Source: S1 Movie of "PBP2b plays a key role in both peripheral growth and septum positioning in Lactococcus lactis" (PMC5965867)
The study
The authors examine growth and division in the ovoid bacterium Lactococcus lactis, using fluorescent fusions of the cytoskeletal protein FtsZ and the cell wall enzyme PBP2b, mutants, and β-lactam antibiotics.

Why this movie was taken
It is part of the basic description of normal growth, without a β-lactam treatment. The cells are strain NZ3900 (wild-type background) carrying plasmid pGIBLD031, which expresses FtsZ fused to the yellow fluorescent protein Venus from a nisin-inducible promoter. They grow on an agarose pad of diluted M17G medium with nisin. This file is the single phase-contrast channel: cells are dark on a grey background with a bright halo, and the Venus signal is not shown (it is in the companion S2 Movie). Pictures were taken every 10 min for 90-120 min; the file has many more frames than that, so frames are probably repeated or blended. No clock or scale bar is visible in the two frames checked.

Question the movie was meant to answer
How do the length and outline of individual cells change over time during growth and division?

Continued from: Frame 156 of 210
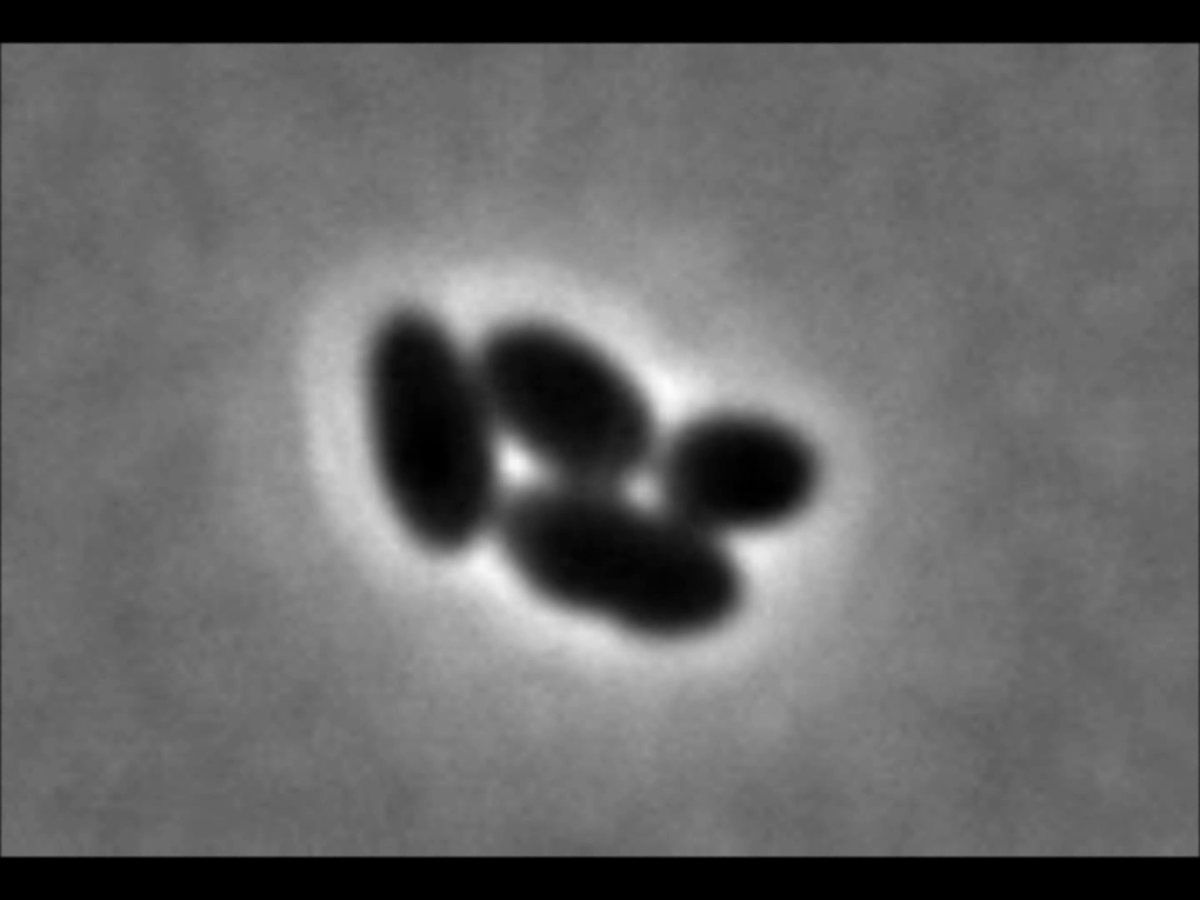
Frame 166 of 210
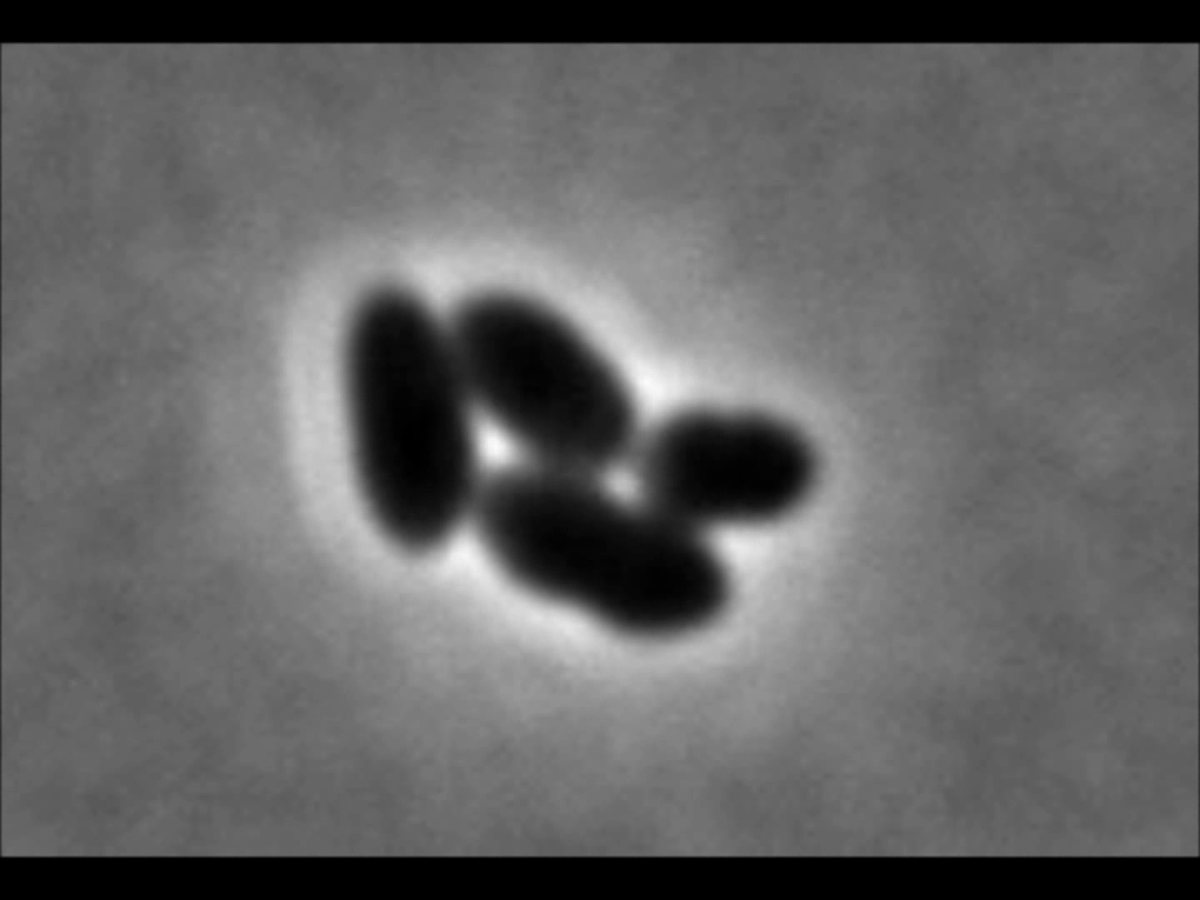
The small daughter is now constricting while it is still the shortest of the four. Its free flank has a shallow notch near midcell, where septal synthesis has probably begun drawing the wall inward, and it is roughly 10% longer with no visible widening. Two clearly longer daughters still lack a definite notch, although one flank of each has become straighter. This weakens the earlier suggestion that small birth size delays constriction. Onset may follow relative growth since birth or time in the cycle instead, though tilt could be hiding some of the small cell's length.

The longest daughter gains about 7–8% in length while the notch on its free flank stays about as shallow as before. Constriction has begun there but elongation still dominates, so a first notch need not be followed by steady furrowing. The unnotched pair of cells lengthens by a similar amount, fitting continued peripheral synthesis, and growth probably causes their slight turning and sliding. All this arrives in one step, probably one new exposure, so which events came first within it is unknown.

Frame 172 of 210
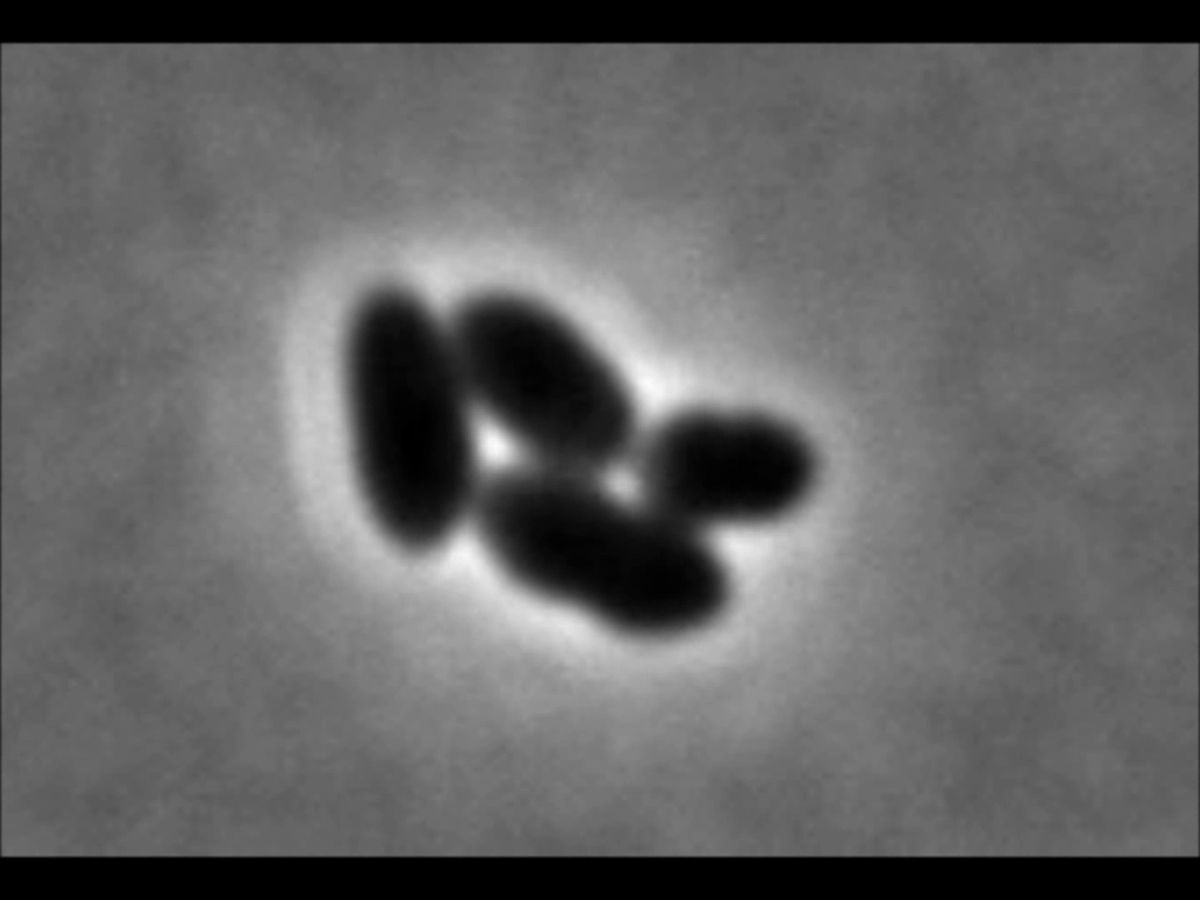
None of the four daughters visibly grows, constricts or turns over this interval: their lengths, contacts and the notches in the longest and smallest cells all stay the same. These frames are most likely repeats of one 10-min exposure, so they do not show that septal or peripheral wall synthesis has paused.

The state they hold sharpens the comparison between cells. One unnotched daughter is now almost as long as the notched longest one, yet the smallest, at roughly two-thirds of their length, already has a shallow indentation. A single threshold length for visible constriction is therefore hard to defend here, as in the first cycle. The smallest cell's notch is still slight and clear on only one flank, so it needs to deepen at the same place before it counts as a furrow. If the two unnotched daughters indent at midcell next, all four will be dividing within a few sampling intervals despite their different sizes.

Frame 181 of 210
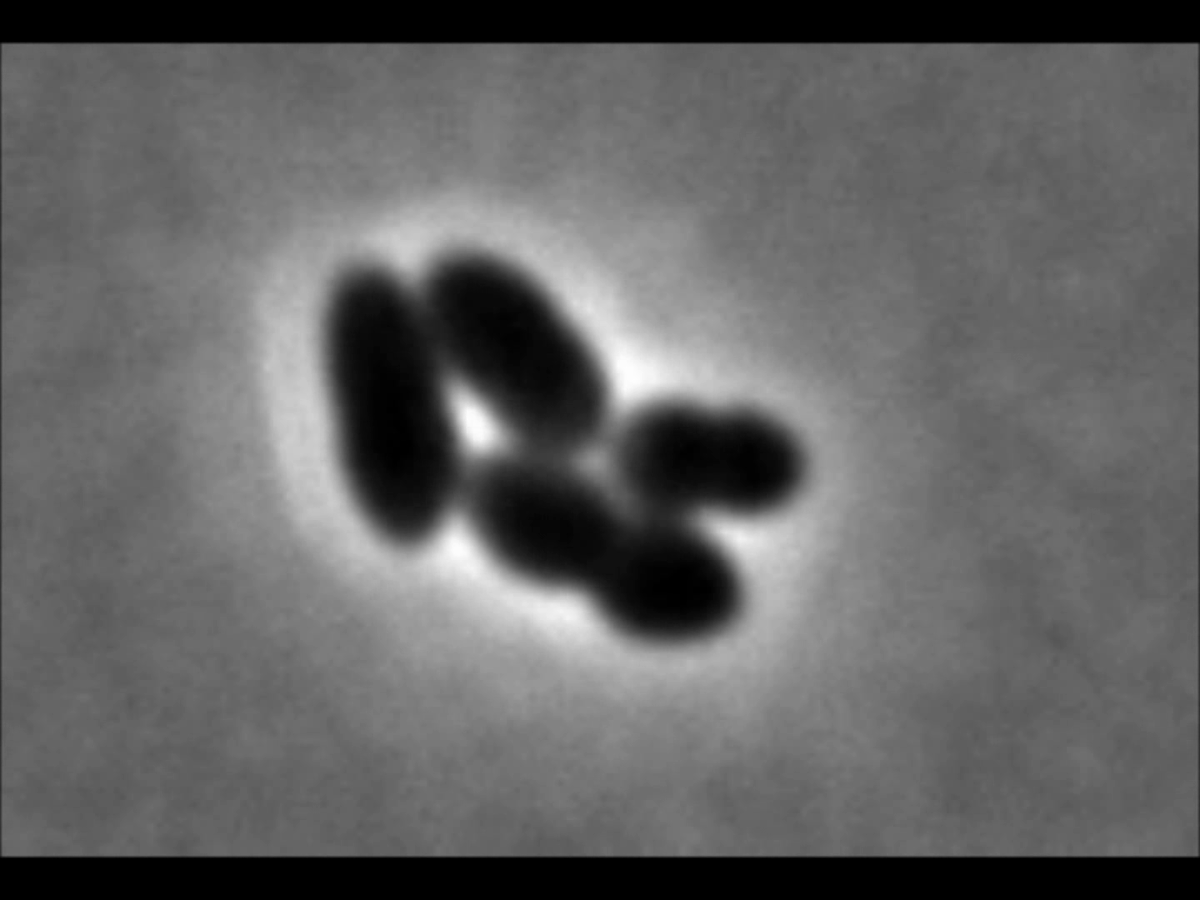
The longest daughter is now well into septation, and the smallest has followed it into a true division furrow. The longest cell's notch has deepened sharply at the same site, leaving two ovoid halves joined by a still continuous neck. Septal synthesis is probably building the cross-wall there while hydrolases start to split it from outside, although the smallest cell partly hides its inner flank. The smallest cell is now indented on both flanks near midcell, which makes tilt or bending an unlikely cause of its earlier notch.

The two other daughters still lack a definite notch, yet each is clearly longer than the constricting smallest cell, further evidence against one shared threshold length. The longest daughter gains roughly 12–15% in length and the other three about 6–9%, all with little widening, so peripheral synthesis probably continues both before and during constriction. The cells also shift slightly against each other, probably pushed by growth. The change comes in one step, so its speed within the sampling interval is unknown.

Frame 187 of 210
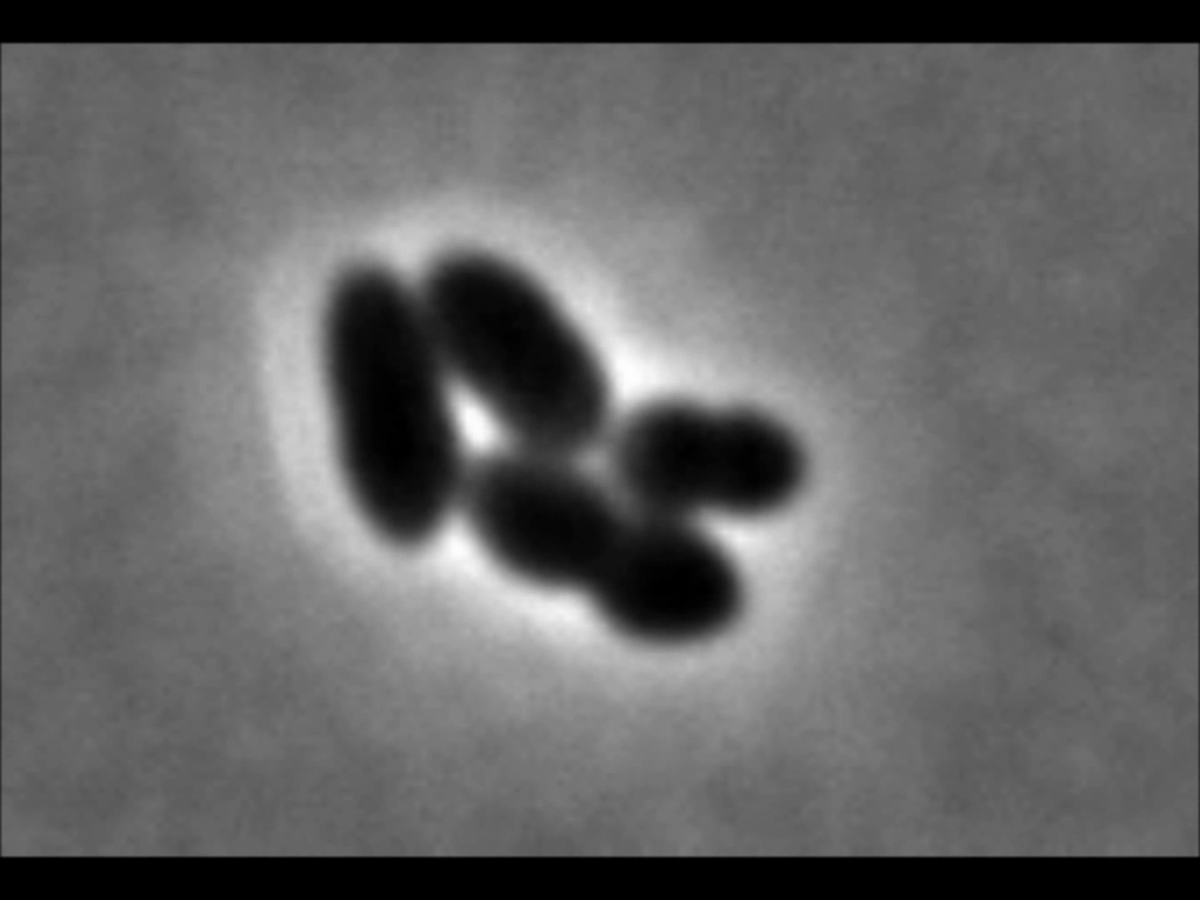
None of the four daughters visibly grows, constricts or turns over this interval: their outlines, contacts and both furrows stay the same. These frames are most likely repeats of one 10-min exposure, so they do not show that septal or peripheral wall synthesis has paused.

The state they hold does show how division is oriented. The two furrows lie at an angle to each other because the cells have pivoted apart, yet each runs across its own cell's long axis. This fits an FtsZ-guided site set by each cell's own geometry, not by its neighbours. The longest daughter's halves are also slightly out of line at their neck, probably because crowding presses on a thinning joint, much as a joint bent before it opened in the last cycle. A narrower neck there in the next real exposure would show septation progressing.

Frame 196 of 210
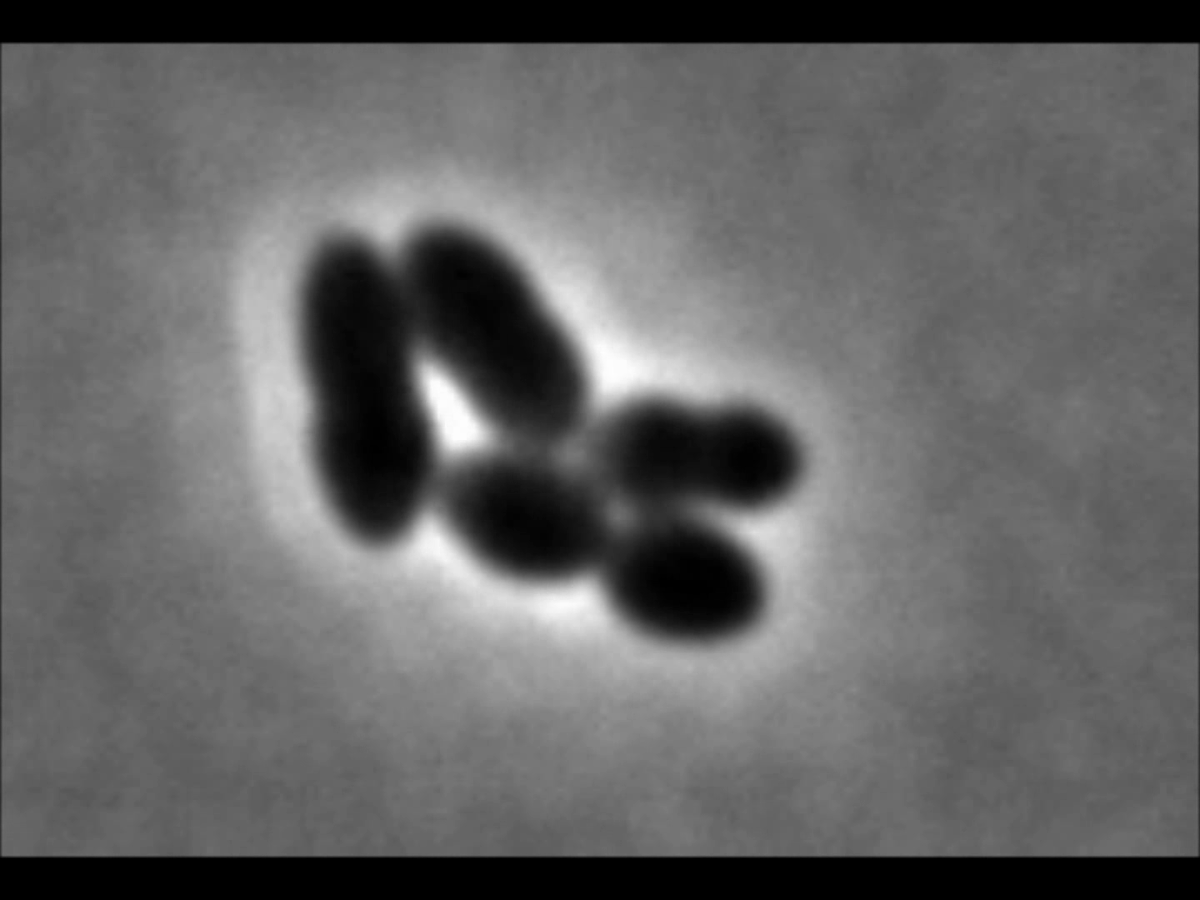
Division has now spread to all four daughters, while the longest is completing its constriction. The long cell that had stayed smooth now has a clear notch near midcell on its free flank and a weaker one opposite, so septal synthesis has probably begun shaping its wall there, though a slight kink at the same place may contribute. Its neighbour now has a shallow dip near midcell on its outer flank, about as deep as the first notch of the longest daughter. It is therefore probably starting to constrict too, although the opposite flank does not yet confirm a furrow.

The longest daughter's neck has shrunk to a faint, thin bridge between two ovoid cells with rounded new poles. The cross-wall is probably nearly or fully closed and being split by hydrolases, although phase contrast cannot show whether the cytoplasms are separate. The smallest cell's furrow also deepens, confirming that it constricted before two longer cells.

All four lengthen by roughly 10–15% with little widening, so elongation again overlaps with division. The change arrives in one step, so the order within it is unknown.

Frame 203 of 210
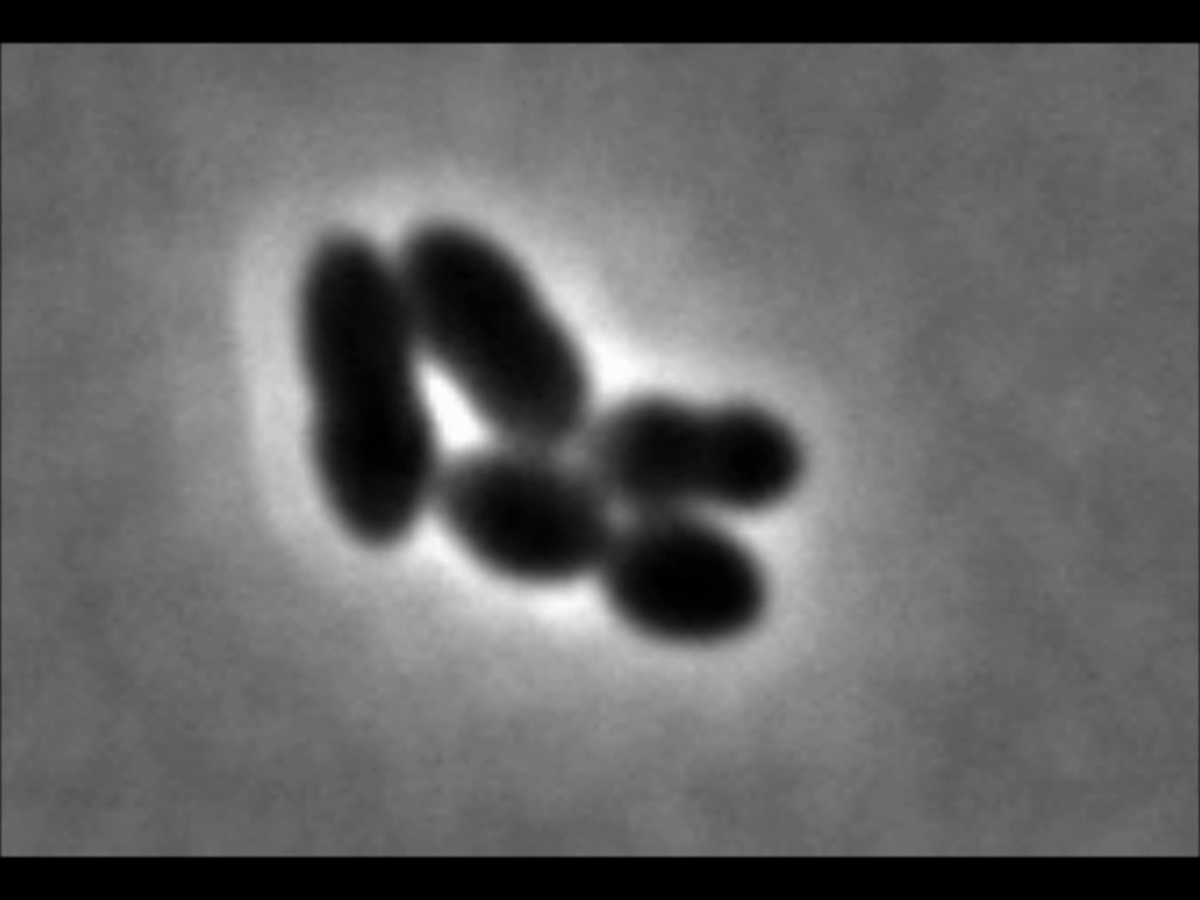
None of the four dividing or elongating daughters visibly grows, constricts or turns over this interval: their lengths, furrow depths and contacts all stay the same. These frames are most likely repeats of one 10-min exposure, so they do not show that wall synthesis or septation has paused.

The state they hold shows how uneven the next generation will be. The longest daughter has produced two clearly elongated ovoids, whereas each half of the smallest cell is hardly longer than wide, so that cell is about to yield nearly round daughters. Width differs much less than length between these cells, which fits growth mainly by peripheral wall insertion and size inequality carried mostly in length. The smallest cell has therefore not made up its length deficit before dividing, although its less sharply focused inner half suggests a slight tilt that could shorten it in projection.

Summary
*Lactococcus lactis* grows by inserting wall near midcell, constricting there and splitting the finished cross-wall. Each exposure is held for 15 frames, so the movie holds 14 exposures, nominally 10 min apart (about 130 min).

Two unequal sisters joined at a deep neck (frame 1) had pivoted apart by frame 31 and elongated at nearly constant width. The longer was first notched by frame 65, and both were constricting by frame 91. By frame 106 four daughters stood pole to pole, one small and round. Their joints opened by frame 136. A second round followed: the longest daughter was notched by frame 151, the smallest by 166 and a third clearly by 196, when the longest had nearly finished and the fourth showed a first shallow dip. The longer lineage thus returned to the deep-neck stage twice, in roughly 70 and then 60 min if steps are 10 min.

Only outlines were seen here; septal synthesis, PBP2b-dependent elongation and hydrolase splitting are inferred from other work. The companion FtsZ-Venus movie shows a band near midcell in both sisters from its first exposure, before any notch. The bands later become double, and a band crosses each daughter around the time the joints open. In *Streptococcus pneumoniae*, FtsZ likewise moves early toward the daughters' future division sites (PMC6386697).

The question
The movie answers this clearly for the sequence of shapes, but only partly for rates. Cells first lengthen as smooth ovoids with little widening (frames 31–51), develop a shallow midcell notch (65), then constrict on both sides while still lengthening (80–106). They end as two ovoids at a thin bridge, and the daughters repeat the sequence (151–203). A cell typically gains about 4–10% in length per exposure before deep constriction, and up to 15% during it. Projected length rises by roughly 50–70% from deep neck to deep neck in the first sisters and the longest daughter. Elongation therefore continues through constriction instead of stopping when it begins. Coarse sampling, blur, tilt and the lack of a scale bar prevent exact growth curves, onset times or septum closure from being measured.

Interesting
1. *Sisters fall out of phase.* The longer cell's daughters began at similar length, yet one was notched by frame 151 and the other only by 196; the far shorter round daughter was notched by 166. Growth since frame 106 at first notch ranged from about 15% to 55%, so neither one length nor one fold-increase explains this. I am fairly sure of the order in these few cells. Tracking many lineages with FtsZ and chromosome markers would test what sets the timing.

2. *Off-centre division, and division that outpaces growth.* The shorter starting cell gave a small, nearly round daughter that stayed shortest. Cells also gained less than a doubling of length per cycle: total outlined area doubled in roughly 105–110 min while the longer lineage divided about every hour, so its newborn cells became shorter. Natural variation, adaptation to the pad or extra FtsZ-Venus could explain either result. The trend is convincing in this cluster, its cause unknown. Compare nisin doses and plasmid-free cells.

3. *Joints release early.* Sisters pivoted within one or two exposures of deep constriction, forming a cluster instead of a chain. Growth pressure on a hydrolase-weakened wall is plausible, but unproven. *acmA* mutants, which form chains (PMC3738550), are the natural comparison: faster imaging of wild-type and mutant, with membrane and wall labels, would separate septum closure from wall splitting.

